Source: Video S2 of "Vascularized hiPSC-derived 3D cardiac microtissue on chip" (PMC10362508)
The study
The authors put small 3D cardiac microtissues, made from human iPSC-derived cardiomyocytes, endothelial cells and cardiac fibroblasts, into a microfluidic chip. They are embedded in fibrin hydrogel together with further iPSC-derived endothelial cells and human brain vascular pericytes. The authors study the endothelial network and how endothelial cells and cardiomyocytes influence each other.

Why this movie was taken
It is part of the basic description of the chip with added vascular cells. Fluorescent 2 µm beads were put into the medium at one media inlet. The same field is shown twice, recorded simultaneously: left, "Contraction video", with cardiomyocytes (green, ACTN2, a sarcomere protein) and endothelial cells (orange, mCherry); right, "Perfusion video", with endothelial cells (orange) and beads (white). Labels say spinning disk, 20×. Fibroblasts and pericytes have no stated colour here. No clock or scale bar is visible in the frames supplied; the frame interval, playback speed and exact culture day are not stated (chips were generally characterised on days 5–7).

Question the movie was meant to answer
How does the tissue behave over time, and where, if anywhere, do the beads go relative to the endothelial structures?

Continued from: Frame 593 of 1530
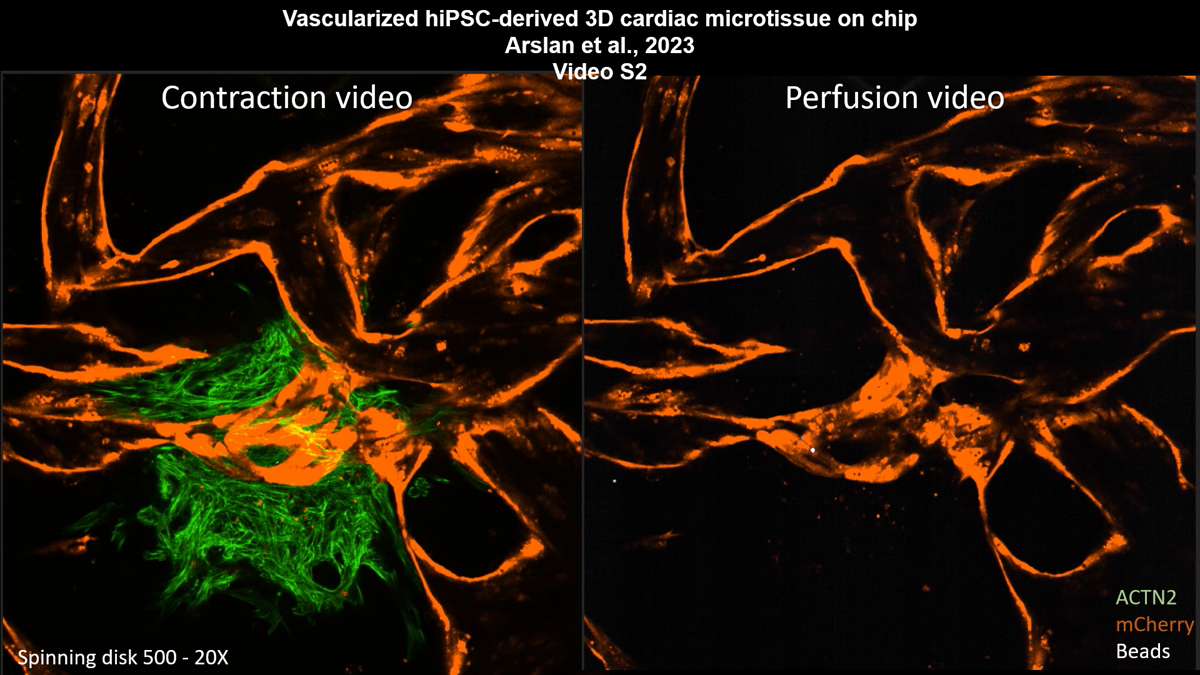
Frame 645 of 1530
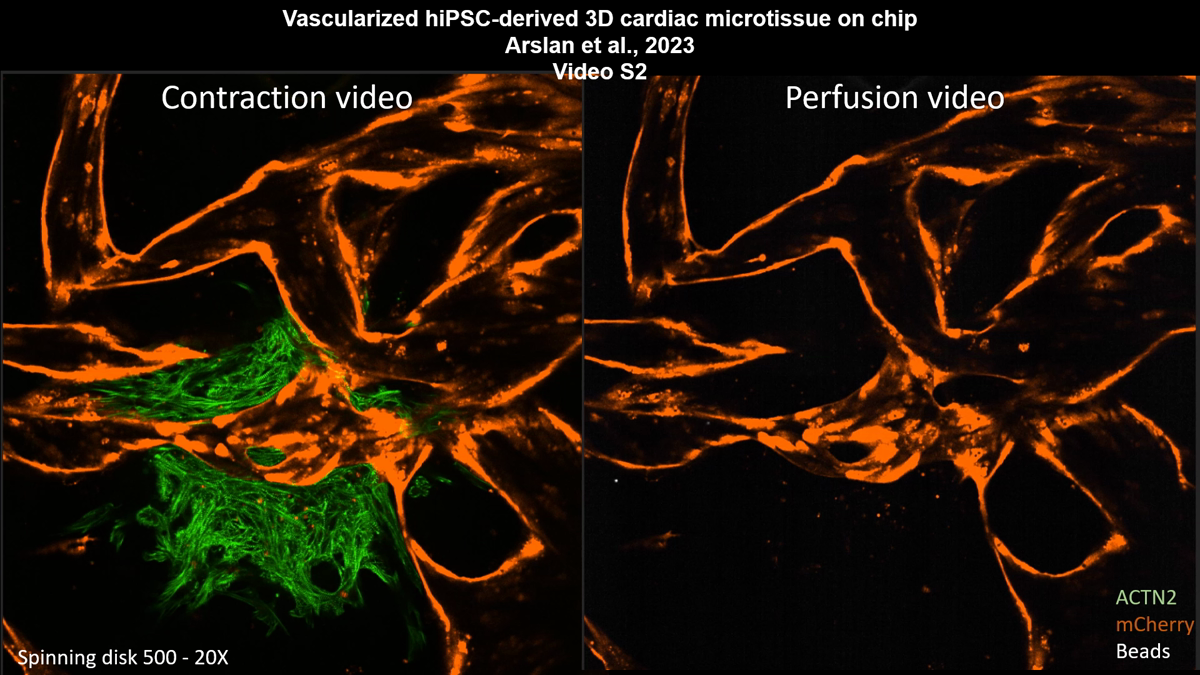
The cardiomyocytes squeeze the core and apparently push a bead backwards out of it. Both core beads disappear in a single exposure as the perfusion-panel core reaches the dense-patch state. A short, elongated streak appears instead in the vessel leading to the core, upstream of where the walls converge. It then dims and drifts slightly farther from the core while contraction lasts. The jump back is about a third of the core's length, yet the nearby vessel walls hardly move, so fluid rather than tissue probably carried the bead. Identity is inferred because two beads vanish and one appears, but a newcomer should be moving toward the core. Contraction thus probably empties part of the core's lumen into its feeding vessel against the inlet pressure. In the coronary circulation, contraction likewise compresses small vessels and sends back a wave that slows inflow (PMC3968589).

As the core begins to refill with striped endothelium, no bead is yet seen at its former place. The spot outside the wall is again nudged slightly toward the tissue.

In the contraction panel, the replayed ACTN2 fibrils leave the core early and the tissue then rests.

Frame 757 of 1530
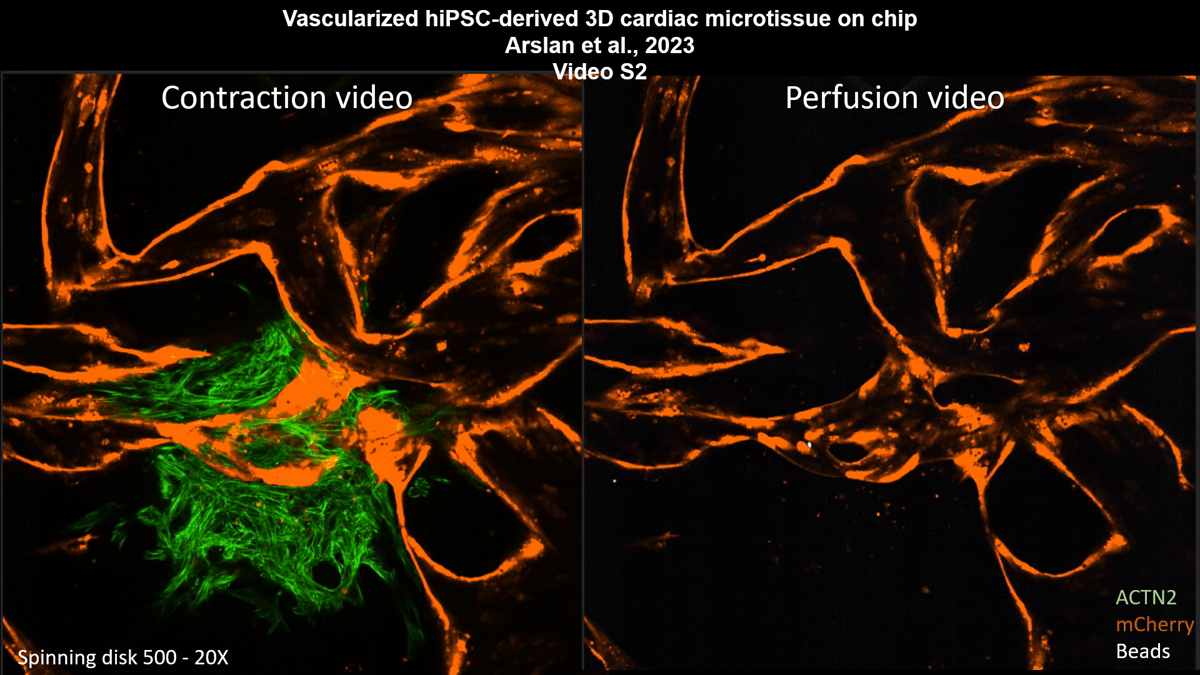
Relaxation brings a bead back into the microtissue's endothelial core. As the perfusion-panel core settles from the striped state into its thinner, gapped form, the bead in the feeding vessel disappears. In the same exposure a bead lies among the endothelial cells beside the small opening, close to where one was before the beat. Most simply it is the same bead, pushed out by contraction and drawn in again as the compressed channels reopen. Hearts do something similar: myocardial relaxation decompresses small vessels and sucks blood into them (PMC3968589). The bead then advances only slightly through the long rest, so local flow there is slow or the passage is narrow. The beat therefore moves luminal fluid to and fro, on top of a slow pressure-driven drift. Flow out of the core remains unshown, and the spot outside the vessel wall has returned to its place.

The contraction panel replays its second beat and then its first. The dense upper endothelial patch and crossing ACTN2 fibrils look almost the same in both, so the same coupled cells probably shorten along the same paths each time.

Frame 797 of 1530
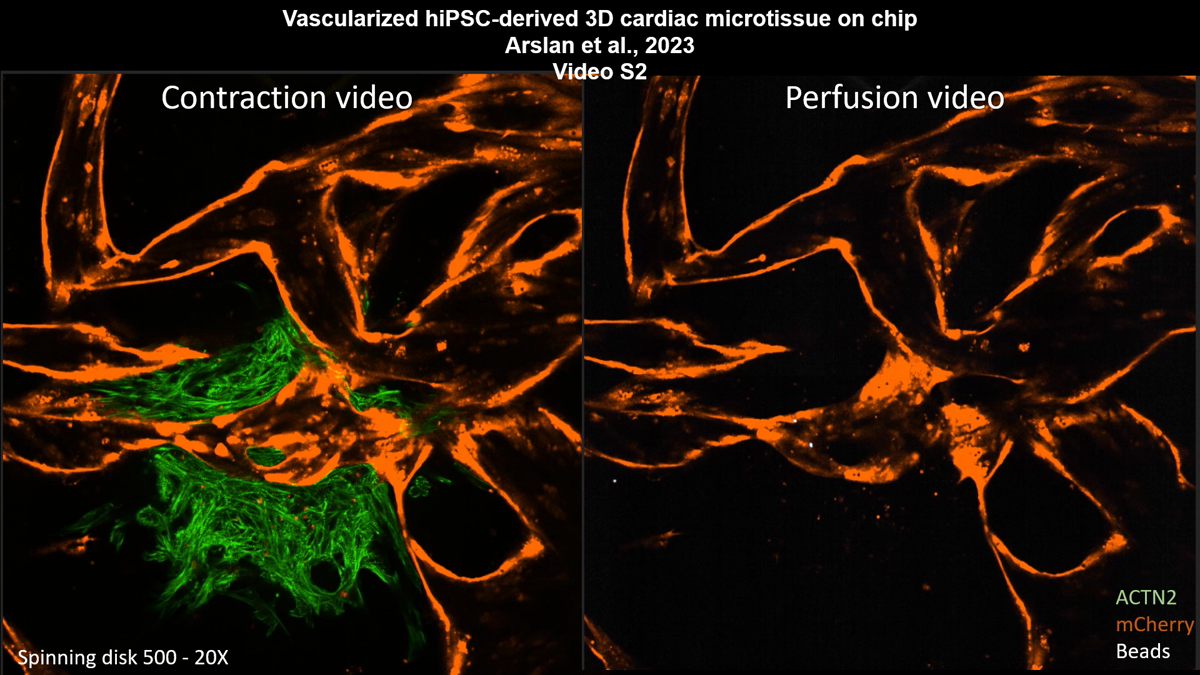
The endothelial channel keeps delivering beads to the microtissue, so its entrance has not been plugged by the bead already inside. In the perfusion panel the core stays in its gapped resting form for most of the interval, then jumps to the contracted state, with a dense upper patch over a dim centre. A second bead appears just past where the feeding vessel's walls converge and moves a little farther in along the core's upper margin, behind the bead in the core. Its separate arrival at the same entrance supports a shared open path, although its approach is not resolved.

The bead in the core has barely advanced, which fits a narrow passage, wall contact or very slow local flow. It holds position while the endothelium shifts, probably because beads and mCherry are captured at slightly different moments, so this does not show how it will respond to the beat. No exit is seen.

In the contraction panel the replayed first beat ends: the crossing ACTN2 fibrils withdraw, the endothelium reopens to its gapped form, and the tissue then rests.

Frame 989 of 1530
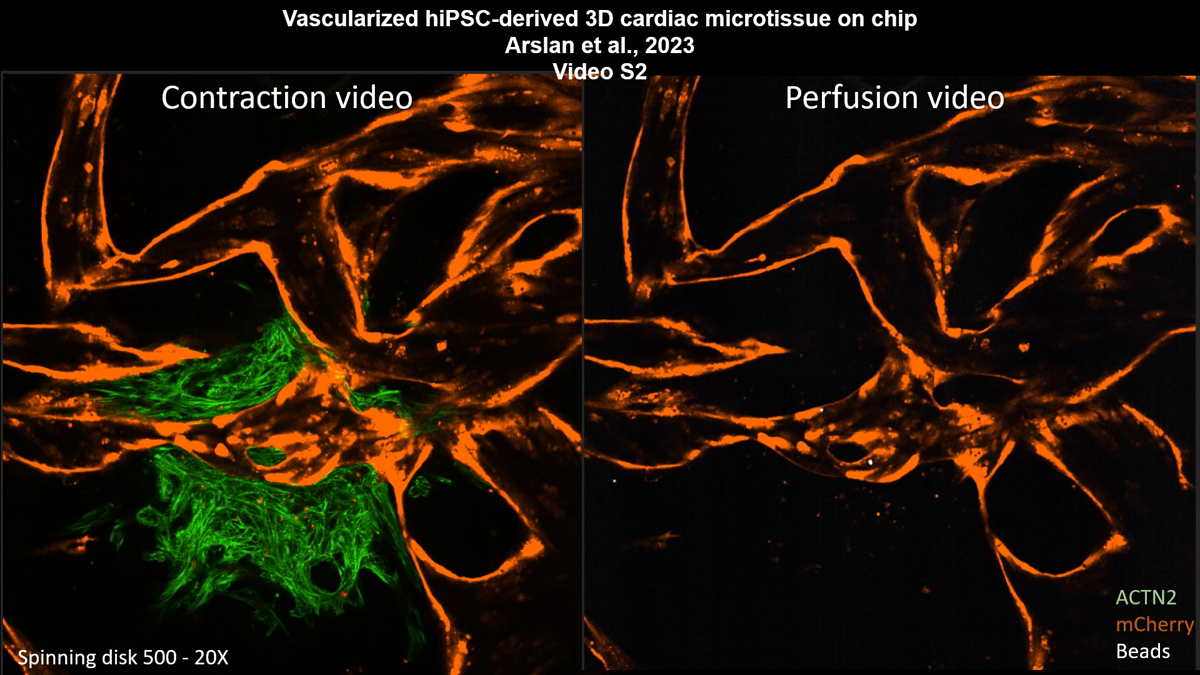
The beat again pushes beads out of the core and lets them back in, and then one travels through the core at rest. During contraction both beads vanish from the core and one appears upstream in the feeding vessel, slipping slightly farther away. On relaxation a bead streaks back among the core endothelial cells and comes to lie deeper than before. This repeats the earlier expulsion and return, so the to-and-fro movement is probably a regular effect of squeezing and refilling.

At rest that bead follows the thin lower wall, passes beneath the small opening and reaches its far side. The surrounding endothelium barely moves, so the bead slides past the cells through open lumen, favouring inlet pressure for this steady advance. The opening it skirts holds the ACTN2-positive patch in the contraction panel, so it is probably cardiomyocyte tissue surrounded by vessel, with flow passing close to it. A second bead advances along the core's upper margin at a similar pace, so the entrance probably divides into at least two paths. Exit from the core is still unseen.

The contraction panel only replays its two beats.

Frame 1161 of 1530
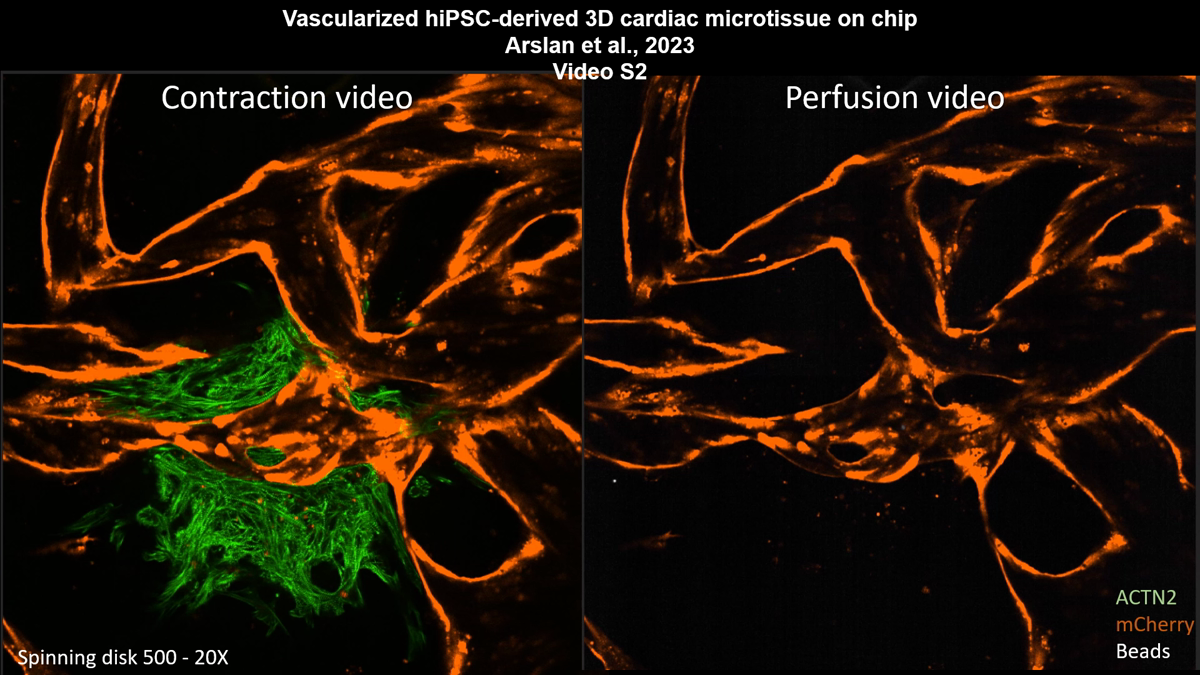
A contraction drives a bead rapidly through the upper margin of the core, perhaps out of it. In the perfusion panel the bead creeping along that margin becomes a long streak deeper in the tissue as the core contracts. In the next two exposures a bead lies just beyond the apex of the core, in the wide vessel, and moves away from it. Most simply this is the same bead expelled forwards, though one arriving from another arm of the wide vessel cannot be excluded. A second bead meanwhile comes in along the usual route of the wide vessel, and soon two beads run down the outer channel together, as expected if both streams join there.

The bead beside the small opening fades during the beat, and after relaxation a faint bead lies higher in the core, creeping toward its far side at rest. If it is the same one, it has moved on through a lumen lying partly outside this optical section; a newcomer is equally possible. The outer channel carries beads faster than the core, so it probably offers less resistance.

The contraction panel replays the same beats, so it cannot show whether the tissue is remodelling.

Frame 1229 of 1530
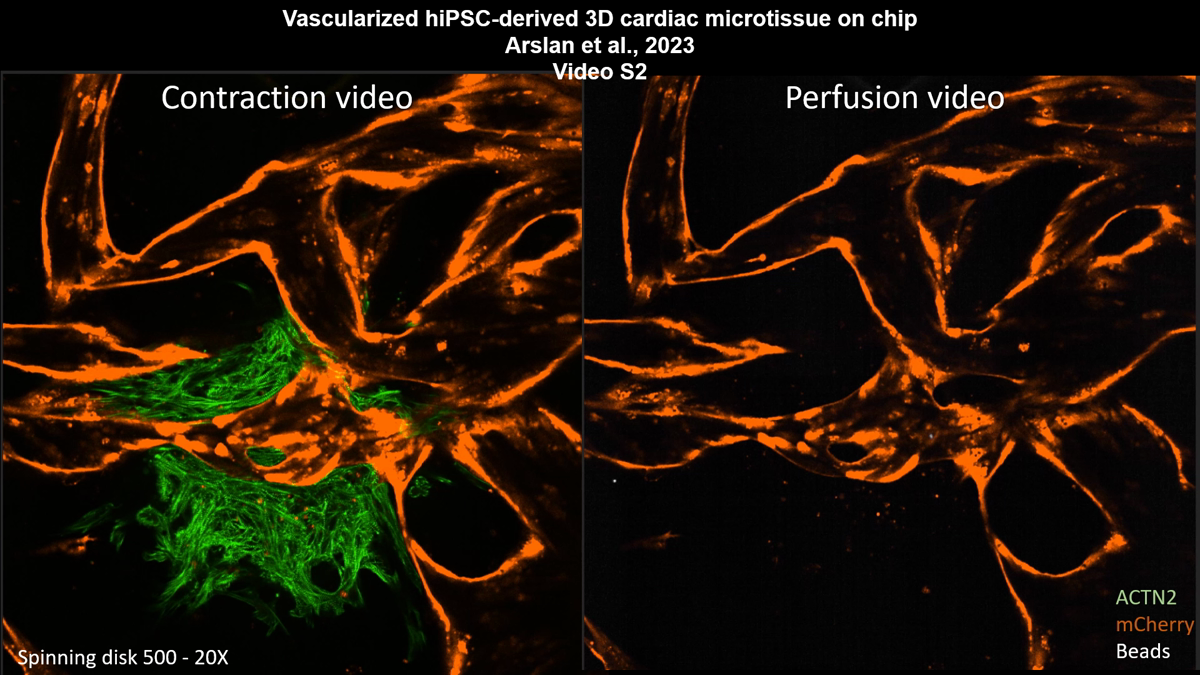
A bead creeps through the far part of the endothelial core while the perfusion-panel core rests throughout. It is faint at first, then brightens as it comes into focus, and it moves past the striped endothelium toward the dense node beside the large loop. The surrounding cells do not move with it, so it is carried through open lumen by a pressure-driven stream. It is now close to the side of the core opposite the feeding vessel, nearer to a through-passage than any bead so far in this part of the tissue. It has not yet left the core. No bead is resolved along the wide outer channel, and the spot outside the wall stays fixed.

The replayed beat in the contraction panel shows very uneven strain. The ACTN2 patch at the core moves farthest, the near edge of the lower cardiomyocyte group less, and its outer part, including the small hole near its edge, hardly at all. The core endothelium changes pattern much more than this sideways motion explains, so it probably moves partly in depth. Attachment to fibrin and vessels may restrain the periphery.

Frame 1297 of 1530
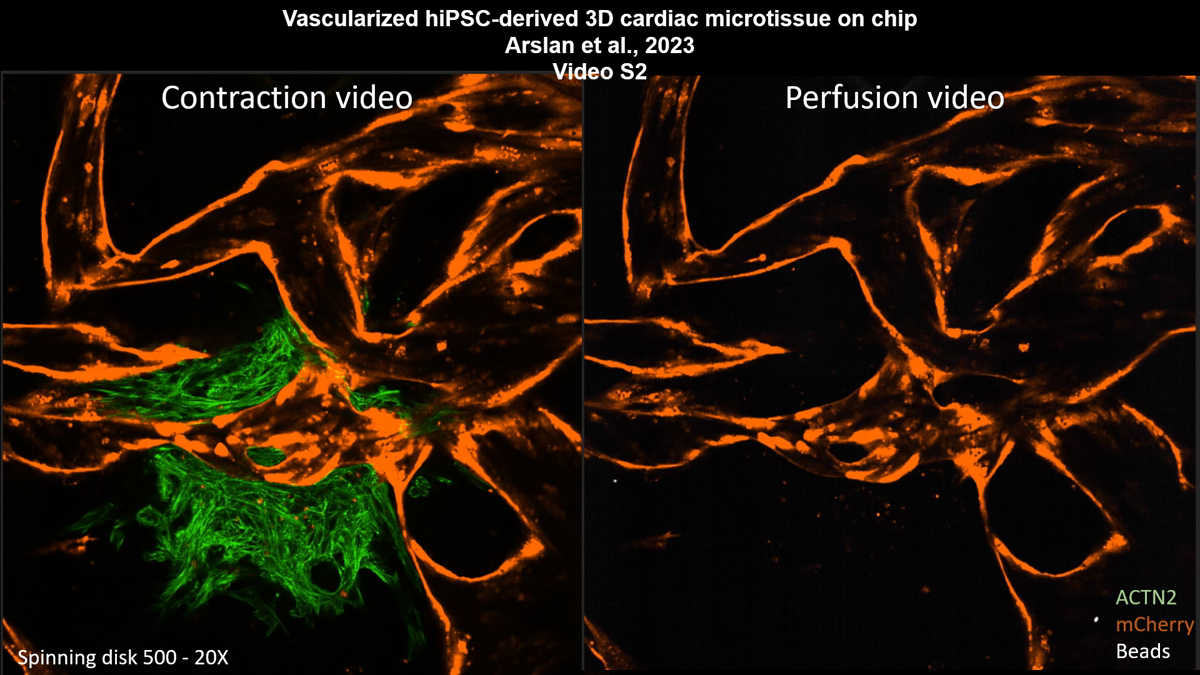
A bead probably now passes out of the core into the outer channel, completing a path through the microtissue. As the perfusion-panel core contracts, the bead in its far part appears as a dotted trace within the endothelial node beside the large loop, ahead of its last position. In the next exposure no bead is seen there, and a bright streak lies just across the loop's upper wall, in the outer channel. No bead was seen approaching through the wide vessel beforehand. Contraction probably squeezed it forwards. One exposure separates the sightings, and a bead arriving out of focus cannot be ruled out, so the exit is likely rather than proven.

The bead then rounds the loop's outer corner and curves back beneath it without entering, supporting the idea that the loop encloses gel and the lumen lies outside it. Its steps shorten steadily. An earlier bead also slowed here while the core was at rest, so a wider lumen probably explains it better than relaxation does. It shows no backflow.

Meanwhile the perfusion-panel core holds its dense patch, refills with striped endothelium and recoils; the contraction panel replays a beat.

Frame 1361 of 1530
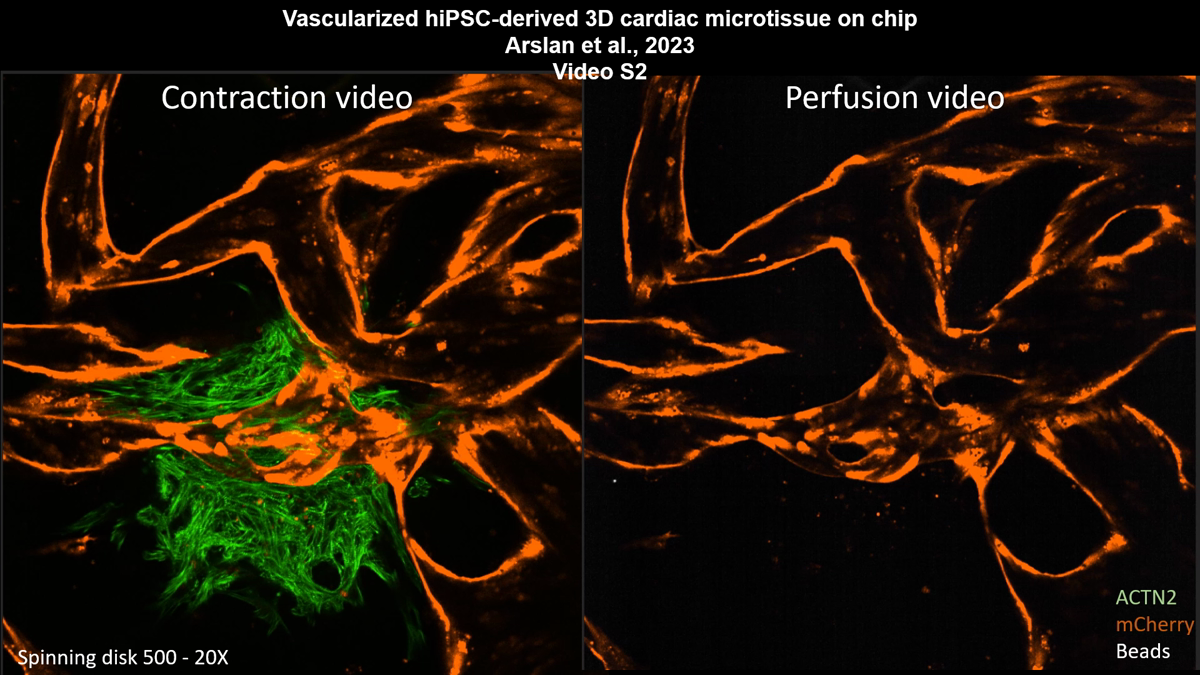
The tissue relaxes in two stages: a quick recoil, then a smaller, slower settling. In the perfusion panel the core becomes thinner and more gapped after its last contraction and then holds still. The contraction panel shows the same sequence in its replayed first beat: the core stays slightly striped, then thins before the second beat brings in the dense upper patch. The late settling probably reflects viscoelastic recovery of cells and fibrin or a slow fall in residual tension. The pattern at the end of the last interval was thus probably still incomplete relaxation.

After the second beat, the striped endothelium returns while ACTN2 fibrils still cross the core, the familiar recording lag during recovery.

Beneath the large loop, the bead moves farther downstream in even steps, reaches the field edge and is lost, having probably left the field. It advances while the perfusion-panel core is not contracting, again favouring inlet pressure for flow in this channel. No other bead is resolved in the vessels or core, so the probable exit seen at the last beat has not been repeated.

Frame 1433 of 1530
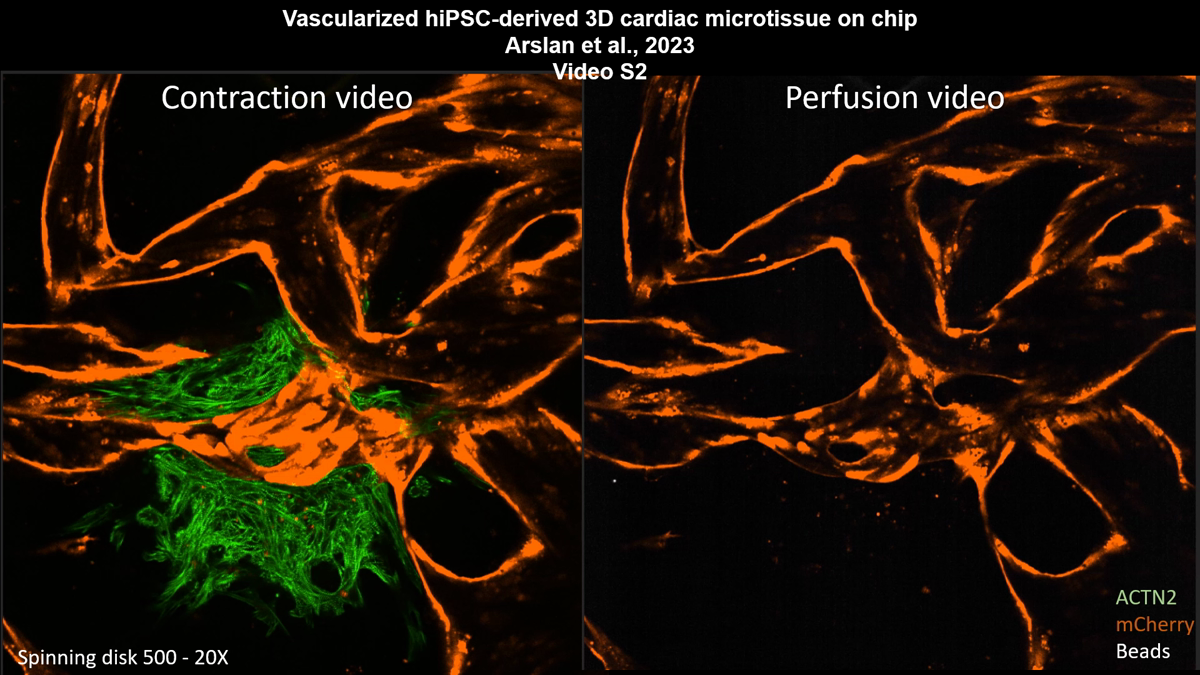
The microtissue stays at rest in the perfusion panel, and its endothelium keeps the same gapped form, so nothing between beats is remodelling it on this time scale. No bead is clearly resolved in the vessels or core, and the spot outside the wall remains fixed. Given the sporadic bead arrivals, this is not evidence of stopped flow. It leaves the probable exit of a bead through the core as a single event without a repeat.

The contraction panel runs through the end of its second beat, starts its clip again and begins the first beat, so it does not report the state of the tissue this late. After the ACTN2 fibrils withdraw, the endothelium settles a little further, as after the first beat, so two-stage relaxation is seen in both recorded beats. The core then fills abruptly with mCherry-positive cells while ACTN2 keeps its resting pattern, the onset stage with the lag between markers. The endothelial opening and its ACTN2 patch hardly shift as the surrounding core fills, so early motion is probably largely through depth rather than sideways.

